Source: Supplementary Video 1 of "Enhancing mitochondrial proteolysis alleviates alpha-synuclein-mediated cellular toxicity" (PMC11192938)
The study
The authors express human alpha-synuclein (α-Syn), a protein implicated in Parkinson's disease, in budding yeast (Saccharomyces cerevisiae), human cells and mice, and use a split-GFP reporter to ask whether it enters mitochondria and what it does there.

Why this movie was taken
It follows live yeast after α-Syn expression is acutely induced; the paper's inducible system is switched on with β-estradiol. α-Syn carries one fragment of GFP (GFP11); the rest (GFP1-10) is fused to the mitochondrial matrix protein Grx5. Green is the reconstituted split GFP, designed to report α-Syn in the matrix. Red is mCherry on the mitochondrial outer membrane (Tom70-mCherry in the video legend; the matching figure legend says mCherry-Fis1TM). Single panel, two colours merged, fluorescence confocal imaging. Frames are 30 min apart, 14 frames; no clock or scale bar is visible in the first and last frames. The exact time of induction relative to the first frame is not stated.

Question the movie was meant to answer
How do the green signal and the mitochondria behave over the hours around induction of α-Syn?

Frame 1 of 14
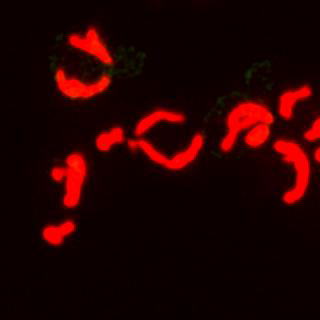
These budding yeast keep their mitochondria as a few branched tubules lying beneath the cell cortex, where fusion and fission normally balance each other and some tubules are passed to each bud. The outer-membrane mCherry shows that arrangement here: long arcs curve along what are probably the edges of cells whose outlines are mostly unlabelled, and short forked or knobbed pieces probably belong to smaller cells, buds or tubules only partly in the optical section. The label is saturated, so tubule width is unreliable.

Inside, the matrix should hold Grx5 carrying GFP1-10, which is dark alone. It fluoresces only once GFP11-tagged α-Syn, made in the cytosol, meets it. Since Grx5 is itself imported from the cytosol, its location matters: signal along the tubules would support entry into the matrix, whereas diffuse signal could mean pairing before import.

At this point the cells have very little reconstituted GFP. Two mother-bud pairs do carry an extremely faint, granular outline at the cell edge, including buds that contain no visible mitochondria, and their neighbours lack it. That fits early or leaky α-Syn expression meeting Grx5 that is still outside mitochondria, although autofluorescence of these cells is not excluded. A slight tint in a few tubules could be the same reporter or channel bleed-through. The network is mostly elongated, giving a largely intact baseline against which to judge α-Syn's arrival and any later fragmentation.

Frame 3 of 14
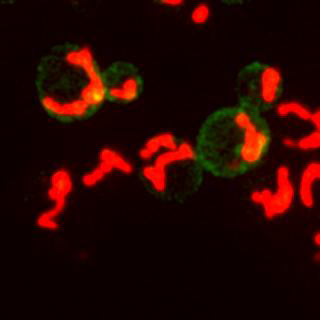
Α-Syn is now accumulating in some cells and meeting Grx5-GFP1-10, in more than one place. Over this hour, the two mother-bud pairs with faint outlines gain reconstituted GFP first as a clear cortical rim with weaker cytoplasmic signal, then as stronger overlap with their mitochondria, including a hot spot near one bud neck. α-Syn binds the yeast plasma membrane in other studies (PMC3263534), so the rim probably reflects pairing with Grx5 not yet imported. The mitochondrial signal fits matrix entry but could also be surface-bound complexes. Mitochondria in dim neighbours show little such overlap, so bleed-through alone is unlikely; expression probably varies between cells. The cell touching the large right-hand mother is now gaining a faint rim of its own, so it may simply be later.

Both buds, without visible mitochondria half an hour ago, now contain one. The mothers probably delivered these along actin cables, though mitochondria could have entered the focal plane. Tubules rearrange but remain elongated, with no clear fragmentation yet.

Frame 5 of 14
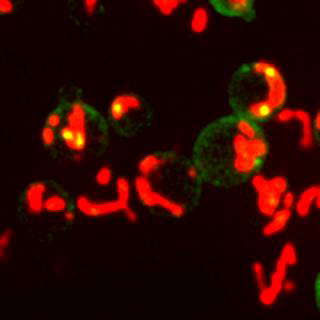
Reconstituted GFP is gathering into a few compact foci on mitochondria rather than filling the tubules evenly, most strikingly in the strongly expressing cells. The left-hand mother shows several foci after half an hour and two bright ones now. Her daughter gains one, while the upper cell of the right-hand pair gains two, near opposite ends of its mitochondrion. Weaker foci also appear on the mitochondria of a lower-right cell with no obvious rim, so clustering does not need a visible cortical pool. A freely diffusing matrix complex should spread, so α-Syn-Grx5 is probably clustering or held in a subdomain, but this could be in the matrix or at the surface. The large right-hand mother keeps one focus beside her mitochondria, so not every focus is inside.

The rim fades in the left-hand pair as foci brighten, consistent with redistribution, although dilution or focus could contribute. Faint rims in neighbours suggest later or weaker expression.

That left-hand mother's long mitochondrial arc is now at least three pieces, possibly early fragmentation, but she has also shifted position, and dimmer cells show broken profiles in this section too. She has apparently started a new bud, so the cell cycle continues.

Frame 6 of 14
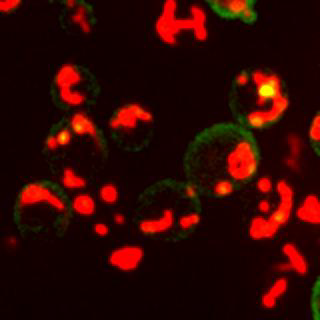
Mitochondria are now in more and generally smaller profiles across the field, so the network is shifting toward fission or at least toward pieces within this section. The left-hand mother's mitochondria have broken down further, the arc in the cell touching the large right-hand mother has split into two main pieces, and the large mother's own have compacted, leaving a separate round, reporter-positive piece. Yet the dim cell below the left-hand mother also replaces a branched tubule with round profiles, with another mitochondrial mass nearby, perhaps in a bud. Rounding therefore does not track reporter brightness, and an H-shaped network elsewhere remains connected, so the change cannot yet be attributed to α-Syn.

The reporter foci look dynamic rather than steadily growing. In the upper cell of the right-hand pair, one focus enlarges while the other dims, so α-Syn-Grx5 may be redistributing or coalescing along the mitochondrion. The left-hand mother's foci weaken, and her earlier daughter's focus is almost lost; dispersal, turnover, dilution or movement out of the optical section could each explain this.

The left-hand mother's new bud has grown quickly and now holds a substantial mitochondrion, so growth and mitochondrial inheritance continue. Visible foci stay on her own mitochondrial pieces, possibly reflecting selective retention, but one section cannot establish that.

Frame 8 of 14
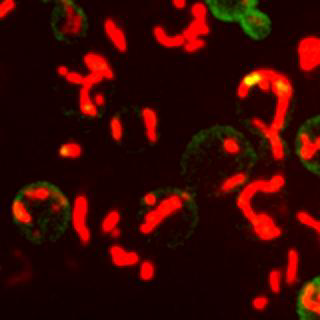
The mitochondria keep remodelling in different directions in different cells. The upper cell of the right-hand pair first shows two nearly touching masses, each with a bright focus and a faint bridge between them, then half an hour later one long arc carrying both. They may have fused or been joined all along. Either way, α-Syn-Grx5 foci are compatible with an elongated network. A forked tubule without bright foci extends beyond this cell's edge, perhaps into a bud, though it could belong to an underlying neighbour.

The large right-hand mother goes the other way: only two short pieces remain in view, less than half her earlier mitochondrial area, and she loses her foci and much of her rim through dilution, turnover, bleaching or focus. The left-hand mother first regains a thin arc, then shows one short piece with a focus and no rim, so she has probably left the focal plane. The compact profiles in the cell below her are now rods, so that rounding was reversible or a matter of orientation.

Her older daughter briefly regains a focus and loses it again, while her newer daughter acquires a small one that persists on a branched network. That weakens the idea that mothers selectively retain foci. The cell at the upper edge keeps a strong rim as its bud enlarges, so reporter signal away from mitochondria persists, and growth continues.

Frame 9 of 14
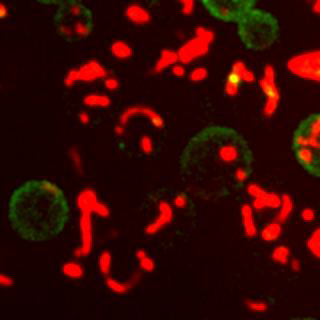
Mitochondria appear more broken up in this section than half an hour ago: profiles are more numerous, and the share of small ones rises from about a tenth to about a third. Less mitochondrial material is in view overall, so a focal shift probably adds to any real fission. The upper cell of the right-hand pair again has two separate pieces in view, each carrying one reporter focus, either because the long arc divided or because one tubule weaves through the section. The foci have not visibly merged or spread, which suggests that α-Syn-Grx5 is clustered or held locally. The stronger patch is now more compact. The forked tubule beside this cell is no longer visible, so whether it had a bud stays uncertain.

Breakup is not confined to reporter-bright cells: the dim cell below this pair replaces a long curved tubule with several pieces, and the left-hand mother's weakly labelled newer daughter goes from a branched network to about four. Another weakly labelled cell gains an arc. Reporter brightness alone therefore does not explain the remodelling.

The rim-labelled cell at far left loses nearly all its mitochondria from view as its rim brightens, probably a plane change, though expression could also have risen. The upper-edge bud keeps growing with a strong rim, so reporter away from mitochondria has not stopped growth.

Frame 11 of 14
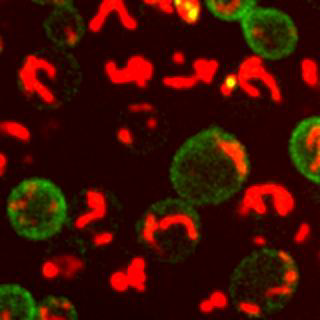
Reconstituted GFP now marks more cells, mostly as a rim and cytoplasmic haze, as expected if α-Syn output is still rising. The large right-hand mother's rim returns over the hour and the adjoining cell below gains one, so her earlier dimming was not lasting loss. Two lower-edge areas also reveal rimmed cells, but growth or a focal shift may have brought these into view.

Her round mitochondrial profiles elongate into a cortical arc with only weak reporter overlap, so returning α-Syn has not fragmented them or rebuilt bright foci. The far-left cell regains several small mitochondrial profiles, supporting a plane change earlier. Its mCherry is dim, as in the upper-edge pair; less mitochondrial material or poor import could leave Grx5 outside, but that is a guess.

The upper right-hand cell's foci first sit at opposite ends of one mitochondrial mass; then only one remains visible, on a small piece. That focus stays compact despite remodelling, favouring a stable cluster. The upper-edge bud enlarges and now shows small mitochondria, so inheritance probably continues.

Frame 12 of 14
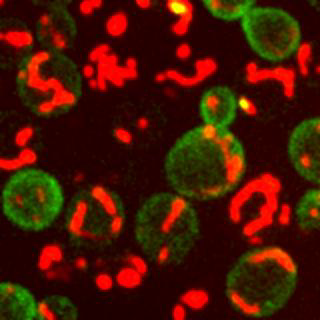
The large right-hand mother has budded and is delivering mitochondria to her daughter, so raised α-Syn has not blocked growth, polarity or inheritance. At the spot where she was slightly pointed half an hour ago there is now a bud about half her width. Her cortical mitochondrion has extended as a strand toward the neck, with one piece at the neck and another in the bud, probably carried along actin cables; these may be joined outside the section. The bud's bright rim shows that the reporter pool reaches it too.

Reporter haze also rises in the upper-left cell with the branched network and in the far-left cell's neighbour. The neighbour's mitochondria look dimmer and thinner as this happens, which extends the link between strong rims and weak mCherry, though focus could contribute. The lower-right rimmed cell now shows two long arcs instead of several pieces, while a reporter-dim network has become lobed, so a rising rim does not by itself break mitochondria up. The far-left cell, with one of the strongest rims, nevertheless shows only a few small, dim profiles, and an effect at high α-Syn levels remains possible.

Compact foci persist in cells without obvious rims, suggesting that cells differ in where most of the complex ends up, perhaps through import efficiency.

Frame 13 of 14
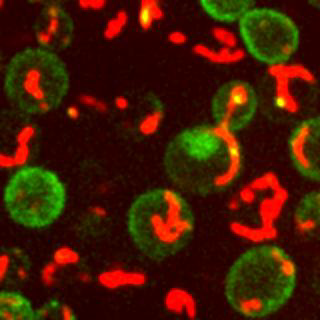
The large right-hand mother and her bud have redistributed their reconstituted GFP within half an hour. Her rim has dimmed by about 40%, while a broad, soft-edged patch about 40% of her diameter now fills the region near the bud neck, and compact foci appear on the mitochondrion, one in her and one in the bud. The patch lies beside the mitochondrion, with little mCherry over it, so it is unlikely to be matrix signal. Its size and place suggest the nucleus positioned for division, but a cytoplasmic α-Syn inclusion or cytoplasm squeezed beside a large vacuole is also possible, and a focus shift could exaggerate the change.

Her mitochondrion now appears as one continuous tubule through the neck into the enlarging bud. Bright foci have thus re-formed on an elongated, inherited mitochondrion.

Elsewhere, the cell below gains haze while its mitochondria become branched, and the upper right-hand cell keeps its compact focus on a forked tubule. The far-left cell remains strongly labelled with very dim mCherry. Its neighbour has almost vanished in both labels, so that cell at least has left the focal plane, and its dim mitochondria half an hour ago say little about α-Syn.

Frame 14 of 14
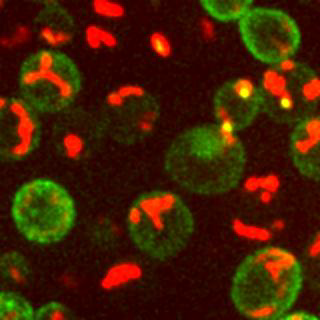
The large right-hand mother's reporter-bearing mitochondria are now concentrated at the neck and in her bud. Her long tubule has left view, and a short piece with an intense focus sits at the neck. Her earlier focus may have been carried budward along actin, though a focal shift could hide the rest. Both foci look larger as the soft patch shrinks and fades. Import or recruitment from that pool could explain this, but so could focus, and the compact focus in the unconnected upper right-hand cell grows somewhat too, so part of the change is probably imaging. The patch's identity stays open.

The upper right-hand cell keeps its compact focus while its mitochondria separate into several masses. The haze and faint rim around it have strengthened, so focus-bearing and rim-bearing cells are not two separate groups.

In the upper-left cell, a compact mass opens into a three-armed tubule with weak, fairly even reporter overlap, compatible with matrix entry or overlying haze. The far-left cell shows only small, dim profiles beneath a strong rim. By the end, reporter haze is widespread and foci remain rare. Mitochondrial profiles are more numerous and typically smaller than in the first frames, but branched tubules survive in some labelled cells, so fragmentation is partial rather than general.

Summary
Budding yeast make GFP11-tagged α-Syn in the cytosol, and the reporter lights up where it meets Grx5-GFP1-10, ideally after both enter the matrix. At 0 h two mother-bud pairs have only a trace of reconstituted GFP, and mitochondria are mostly elongated. By 1 h these pairs gain GFP at the cortex, in the cytoplasm and overlapping mitochondria, with a first hot spot. By 1.5–2 h compact foci mark mitochondria in several cells; they then shift, dim or persist as tubules remodel, and mitochondrial profiles become more numerous and smaller (2–4 h). From 5 h more cells gain rims and haze, probably because α-Syn keeps accumulating, though growth and focal shifts also bring cells into view. The large right-hand mother buds by 5.5 h and passes a mitochondrion to her daughter. By 6.5 h bright foci mark mitochondria at that neck and in the bud. Cells differ greatly throughout, and several reporter-bright ones keep growing.

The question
The movie answers this partly. Reconstituted GFP rises from a trace (frame 1) to widespread by frames 12–14, with mitochondrial foci from frames 3–5. Image background rises too, but less than the rims. Those foci support α-Syn reaching mitochondria, but this resolution cannot separate matrix from surface. In the paper's companion movies, mitochondrial α-Syn reporter persists for 40 min without CCCP but is mostly lost within about 15 min with it, while Grx5 reporter survives CCCP; this favours a pool that depends on membrane potential. Earlier yeast work with this reporter design also reported α-Syn import (PMC11189628). The rims and haze (frames 5, 9, 12, 14) mean much of the reporter is outside mitochondria, probably through pairing with unimported Grx5; the Grx5 movie shows no such haze.

Mitochondria do shift toward fragmentation: countable profiles rise from about 10 to nearly 30, their median size falls to about a third, and small ones go from almost none to a quarter or more. The left-hand mother's arc breaks into pieces, and the far-left cell's tubule gives way to small, dim profiles. The shift is neither general nor steady: dim cells break up too (frame 9), and some labelled cells keep long or branched tubules (frames 12–14). New cells, growth and focus also change the counts. Unstated induction timing, no uninduced control among the movies, single sections and saturated mCherry mean the movie fits α-Syn causing fragmentation but cannot prove it.

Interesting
1. Compact foci stay local while mitochondria remodel, clearest in the upper right-hand cell, where one focus keeps nearly the same size from frames 9 to 14 (2.5 h). α-Syn-Grx5 may be clustered or held at a subdomain such as a nucleoid or ER contact; yeast can import misfolded cytosolic proteins into mitochondria (PMC11189628). In the Grx5 movie the reporter occupies much more of the mitochondria, so focal restriction is probably not a property of the reporter itself, although those cells were under CCCP. I am fairly sure of the compactness, unsure of the site. FRAP, site markers and protease protection would test this.

2. The strongest rims often accompany small, dim mitochondria, as in the far-left cell and upper-edge pair, though not in every frame. These cells may have less mitochondrial material or weaker import, which would leave Grx5 outside; in other yeast experiments α-Syn in mitochondria accompanied lower membrane potential (PMC11189628). Confidence is low, because focus or variable marker expression could produce it. Z-stacks with a second mitochondrial marker, a membrane-potential dye and import assays would help.

3. A soft patch fills the large mother near the neck at 6 h and remains, fainter, at 6.5 h, as mitochondrial foci brighten at the neck and in the bud. It could be the nucleus, an α-Syn inclusion or cytoplasm beside a vacuole. Its presence is clear; its identity and link to the foci are not. Nuclear and vacuolar markers, with faster z-stacks, would decide.

